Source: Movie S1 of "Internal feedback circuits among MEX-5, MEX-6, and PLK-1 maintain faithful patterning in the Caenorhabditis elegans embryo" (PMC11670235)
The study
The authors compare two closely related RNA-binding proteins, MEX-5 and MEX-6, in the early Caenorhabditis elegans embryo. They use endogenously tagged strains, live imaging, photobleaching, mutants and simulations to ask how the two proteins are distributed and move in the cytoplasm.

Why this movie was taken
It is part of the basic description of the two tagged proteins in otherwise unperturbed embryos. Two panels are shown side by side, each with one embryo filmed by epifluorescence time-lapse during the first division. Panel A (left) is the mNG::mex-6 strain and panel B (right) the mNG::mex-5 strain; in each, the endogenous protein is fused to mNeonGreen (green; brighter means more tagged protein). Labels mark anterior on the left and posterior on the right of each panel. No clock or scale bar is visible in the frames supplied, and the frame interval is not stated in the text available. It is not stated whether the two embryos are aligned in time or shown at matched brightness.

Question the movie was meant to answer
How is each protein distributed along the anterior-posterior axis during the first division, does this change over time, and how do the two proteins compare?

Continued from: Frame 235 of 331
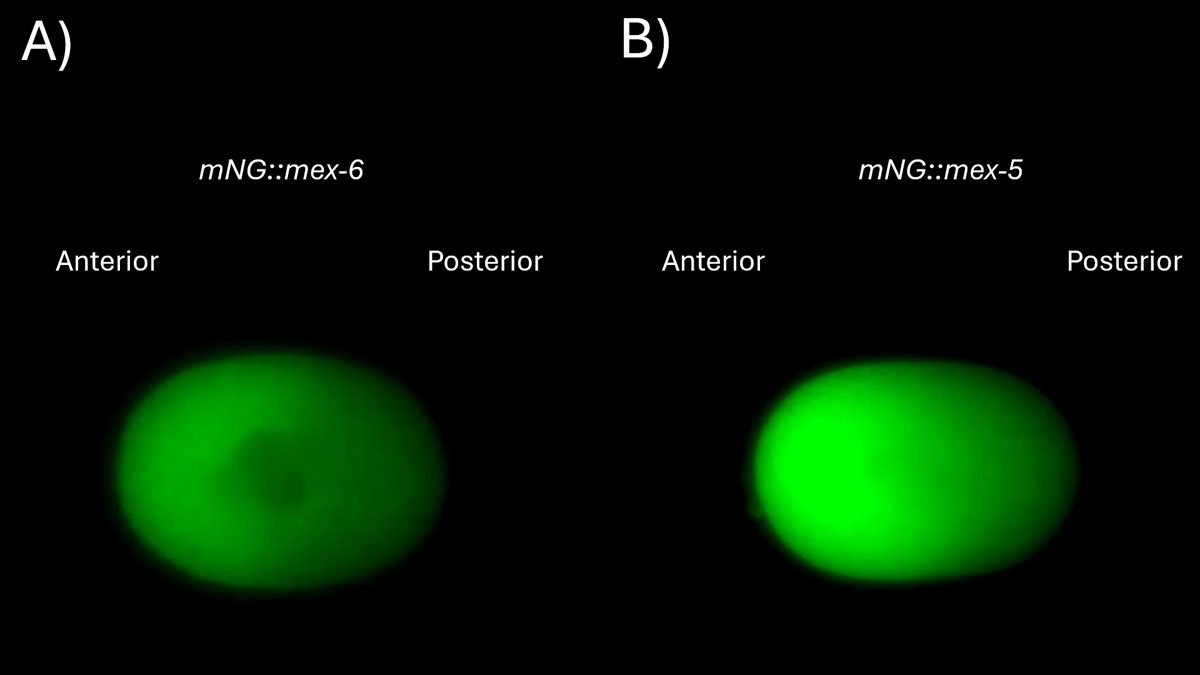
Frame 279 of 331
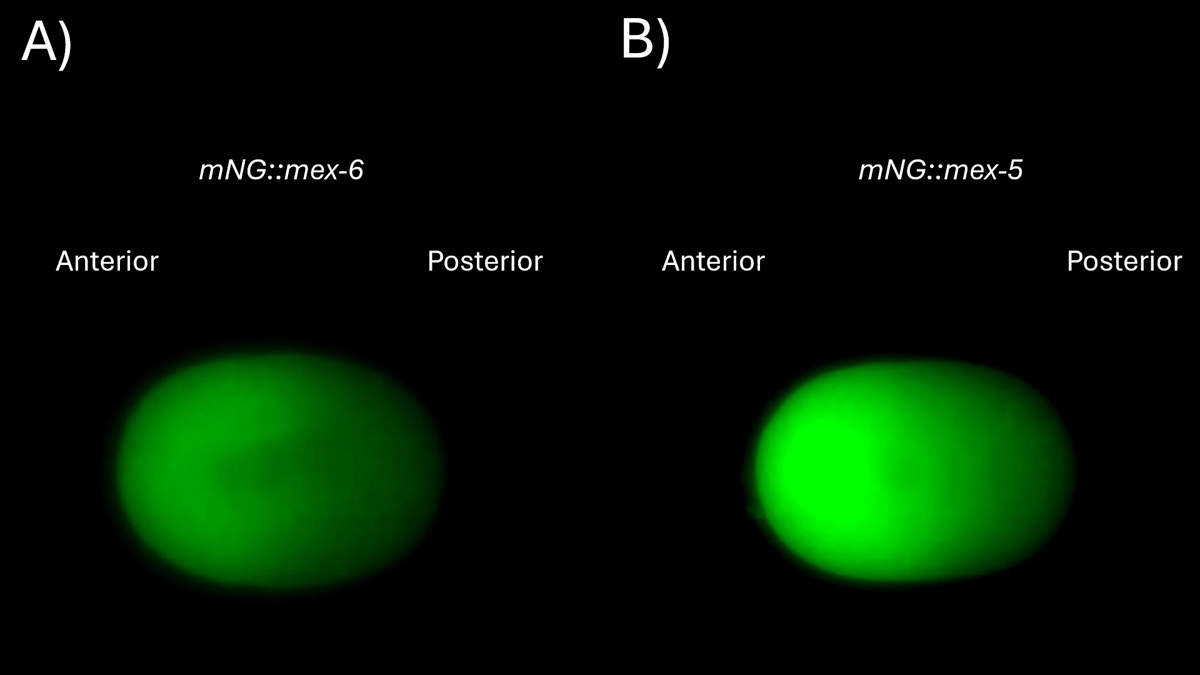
The MEX-6 zygote completes the mitotic entry it had begun. The dark core in its nuclear region fades steadily and is lost by the later part of the interval, as expected if MEX-6 gradually fills the former nuclear volume through increasingly permeable envelopes. A shallow dim wedge persists, reaching from mid-cell into the MEX-6-rich anterior cytoplasm roughly along the long axis and about a tenth dimmer than the cytoplasm beside it. It may mark the spindle and its anterior centrosome region, where dense microtubules take up space, but neither is labelled. MEX-6 remains anterior-high around it, its posterior fading slightly more than its anterior, so loss of nuclear exclusion does not flatten this gradient either.

The MEX-5 zygote holds its gradient nearly unchanged, with a saturated anterior and a graded fall through mid-cell; only the posterior tip dims slightly, which bleaching could explain. A small, faint dim patch just behind the bright zone may be spindle or chromosomes.

Neither cell shows a cytokinetic furrow, so both gradients are in place before division partitions the cytoplasm.

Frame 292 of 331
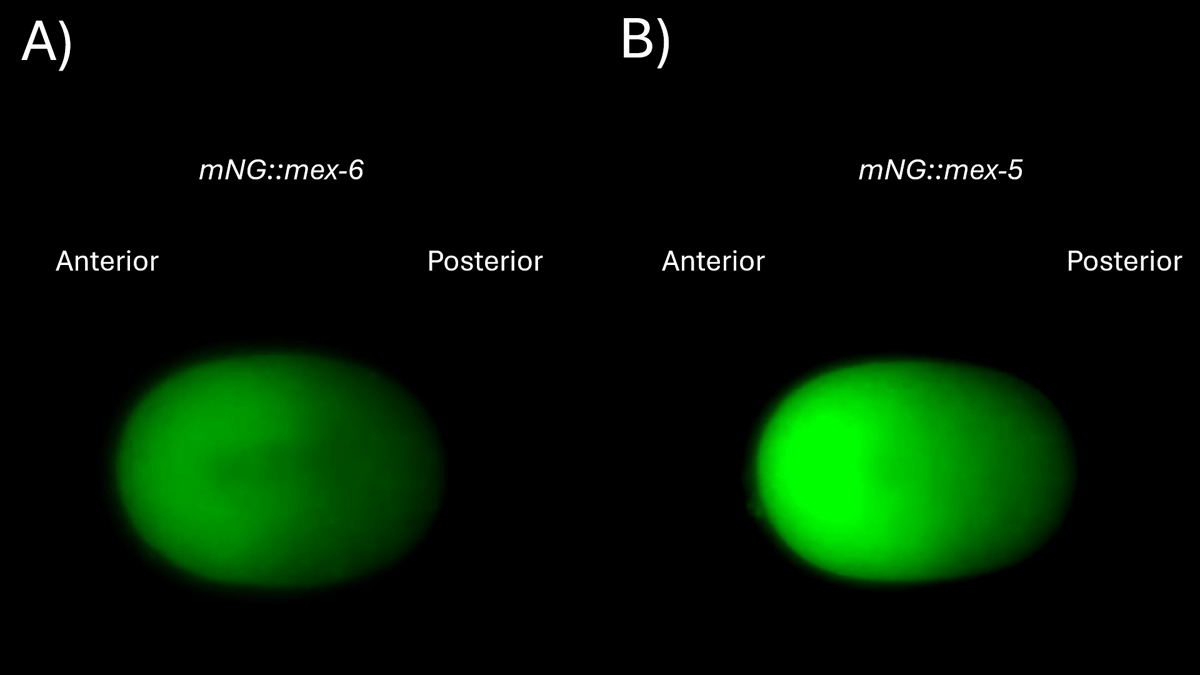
Both zygotes are still in mitosis with no cytokinetic furrow, and their gradients are holding. In the MEX-5 zygote, the display-saturated zone draws back modestly toward the anterior while the cytoplasm beside it stays nearly constant. Slight bleaching or the underlying dim patch would shrink a saturated zone in this way, so it shows neither new anterior accumulation nor further depletion.

The MEX-5 zygote's faint mid-cell patch persists, and its anterior edge now indents the bright zone slightly. It may be the anterior part of the spindle excluding some cytoplasm.

MEX-6 fades by about 2% in anterior and posterior alike, leaving its anterior-to-posterior ratio unchanged, as bleaching would. Its dim wedge stays in place along the long axis. That persistence favours a real structure, probably the spindle and its anterior centrosome region, over a brief focus fluctuation. Spindle elongation and chromosome separation cannot be seen, so anaphase cannot be called in either cell.

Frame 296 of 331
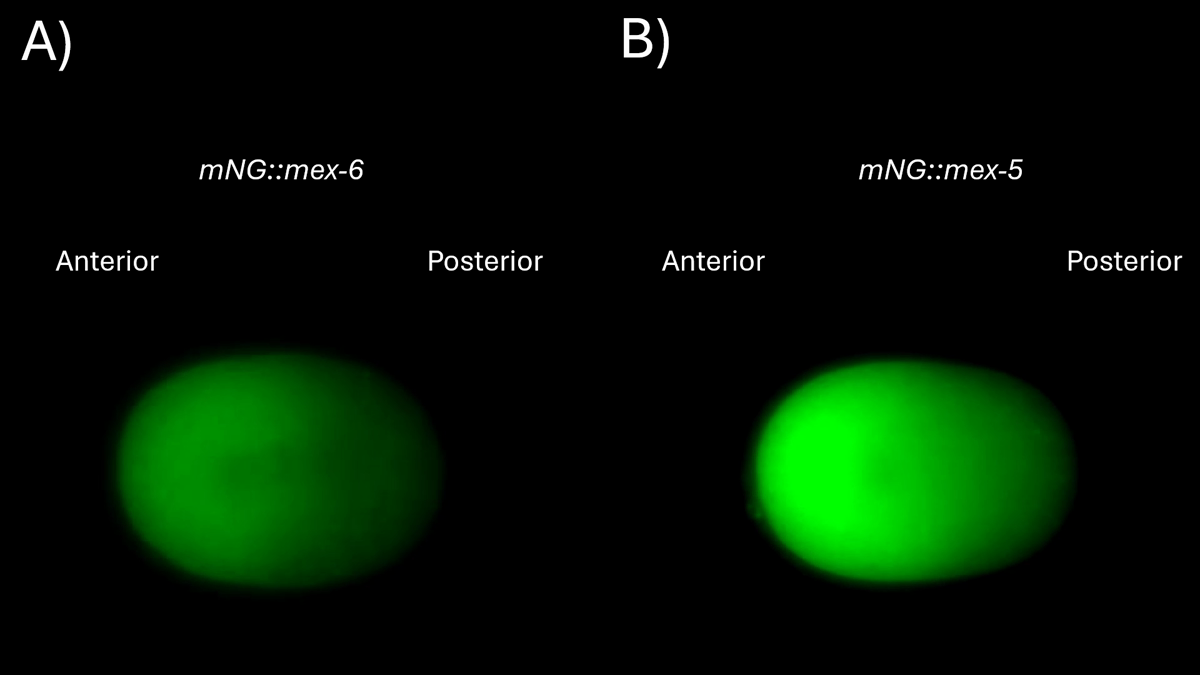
Both zygotes hold their anterior-high gradients in mitosis, and neither has begun to cleave. The MEX-6 embryo dims at both ends by about a tenth in a single step, too fast for protein loss or bleaching, so a change in illumination or focus, or a gap in the recording, is more likely. The anterior-posterior contrast survives the dimming, and the dim zone near mid-cell keeps its place, its anterior end now looking rounder and its posterior part blending into the MEX-6-poor cytoplasm. A spindle with a microtubule-dense anterior centrosome would explain it, but neither is labelled.

MEX-5 is almost unchanged: its anterior stays saturated, and its mid-cell dim patch indents the bright zone a little more clearly, consistent with the spindle region displacing cytoplasm. Faint puncta are becoming visible in the MEX-5 zygote's posterior, perhaps P granules. One flank of this zygote just behind mid-length looks slightly flatter. This could be the first cortical shape change before cytokinesis, but without a matching indentation opposite, it is too subtle to call a furrow.

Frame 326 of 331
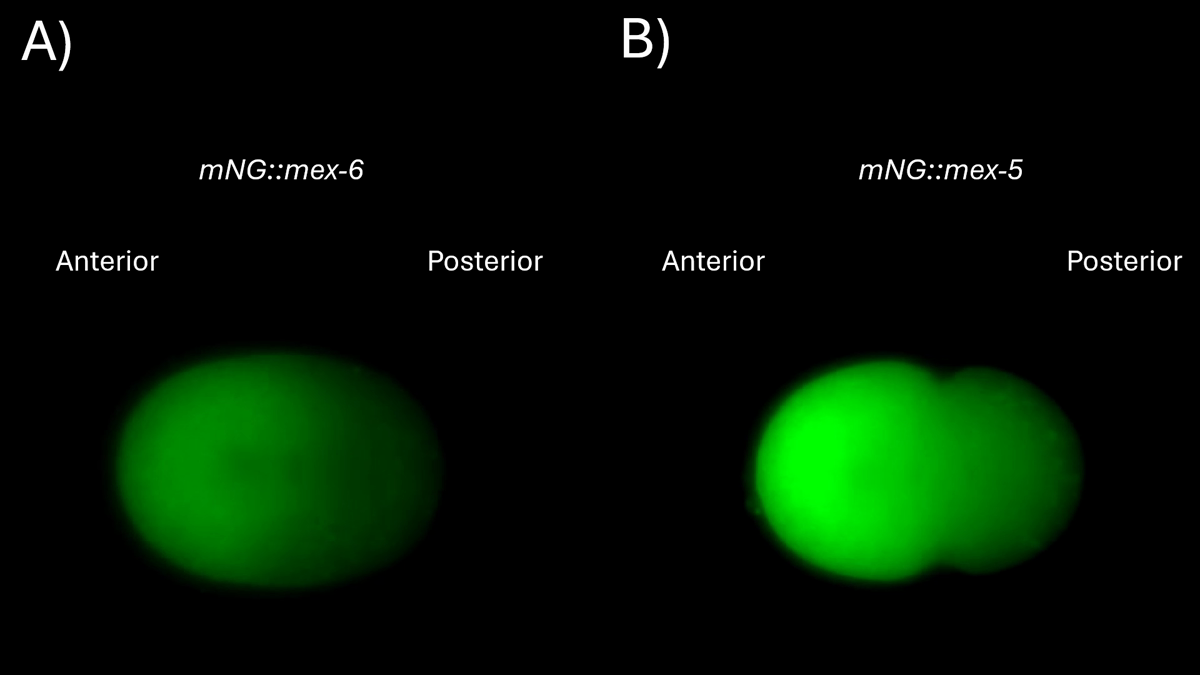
The MEX-5 zygote has begun cytokinesis, so its spindle has probably passed into anaphase unseen. After the slight flattening noted earlier, both flanks indent at nearly the same time and to the same depth, then ingress faster late in the interval. An actomyosin ring positioned by the anaphase spindle is the likely driver. The furrow lies posterior of mid-length, at about 59% of the way from the anterior pole, setting up a larger AB and a smaller P1, and the posterior pole rounds and extends slightly. The faint dim patch in the MEX-5-rich cytoplasm also shifts anteriorly, as a separating anterior spindle pole would, though it is only a few percent deep.

The furrow cuts across the existing MEX-5 gradient, so AB will inherit most of the protein. The two sides now differ more abruptly at the furrow, partly because the cell is thinner there. They remain joined by cytoplasm, so MEX-5 can still exchange. The anterior saturated zone shrinks by nearly half, faster than in the preceding mitosis; a few percent dimming of cytoplasm close to the display ceiling is enough, and bleaching, the changing cell shape or the moving dim patch could each contribute. The posterior puncta become more distinct and may be P granules.

The MEX-6 zygote keeps its gradient and dim central zone but shows no furrow, consistent with its lag in the cell cycle.

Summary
In the one-cell *C. elegans* embryo, PAR polarity sorts cytoplasmic proteins before division. Earlier work showed that PAR-1 speeds MEX-5 diffusion in the posterior, so MEX-5 accumulates in the slower anterior, and that PAR-1 also phosphorylates MEX-6 [PMC6451319]. Times are frame numbers, since no clock is shown; most images are repeated about four times, so the file holds some 76 distinct ones, and the last frame is the first image again.

At frame 1 MEX-6 had no anterior bias and MEX-5 at most a slight one, while the cortex was notched by probable actomyosin contractions. By frame 66 both proteins were anterior-enriched, with pseudocleavage furrows present and the pronuclei still far apart. The pronuclei approached between frames 110 and 151, when both gradients steepened most, and were paired by 192, when both furrows had relaxed. The nuclear regions stopped excluding MEX-5 by about 220 and MEX-6 by about 279, presumably as the envelopes became permeable. Both gradients persisted. By frame 326 the MEX-5 zygote was furrowing posterior of mid-length; the MEX-6 zygote was not. Neither had visibly completed division.

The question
Both proteins start widespread and become anterior-high, with a graded fall toward the posterior. As displayed, MEX-6 goes from equal or slightly posterior-high (anterior-to-posterior ratio 0.95 at frame 1) to 1.2 at 66, 1.4 at 110 and about 1.8 from 166 onward. MEX-5 follows almost the same course, 1.1, 1.2, 1.35 and then 1.8 to 2.0. The rise comes chiefly from posterior loss with a maintained anterior, and the gradients last through pronuclear pairing (192), mitosis (279) and the onset of MEX-5 cytokinesis (326). Direction, timing and displayed steepness are therefore similar, suggesting shared regulation.

The movie answers partly. Distribution and its change are clear, but these ratios are not concentrations: anterior MEX-5 is saturated, so its values are minima; brightness matching and time alignment are unstated; and there is one embryo per protein. MEX-6 dims mostly in abrupt single steps (at 23, 118, 205, 235 and 296) that the MEX-5 panel lacks, so its overall brightness should not be read as protein loss. No difference in steepness is shown. MEX-6 cytokinesis is not seen by frame 326, and mobility is not measured.

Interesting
1. The gradients keep steepening while the pseudocleavage constriction relaxes and a pronucleus crosses the cell (110 to 166), then outlast both. This suggests that continuing mobility differences, not cell shape, build and maintain them. Confidence is high for persistence, moderate for the cause. Test by measuring both gradients and their diffusion after PAR-1 loss and in *nop-1* mutants that still polarise; losing NOP-1 also weakens cortical flow and blocks PAR polarity in some embryos [PMC7848089], so PAR domains must be scored too.

2. A dim zone persists within the MEX-6-rich cytoplasm during mitosis (279 to 326), about a tenth below its surroundings, with a fainter patch, a few percent deep, in the MEX-5 zygote that shifts anteriorly as the furrow forms. Spindle or centrosome regions may exclude these proteins or the complexes that hold them. Confidence is low to moderate, because epifluorescence blurs depth. Test by confocal imaging with tubulin, centrosome and inert-cytoplasm markers.

3. The MEX-6 zygote appears to lag: its nuclear exclusion is lost later and more slowly, and it has no furrow at 326. This may reflect different starting stages, frame intervals, interruptions of the recording, temperature or light damage, rather than the tagged protein. Confidence is high for the displayed difference, low for biology. Test by timing many embryos of both strains and untagged controls from nuclear envelope breakdown.

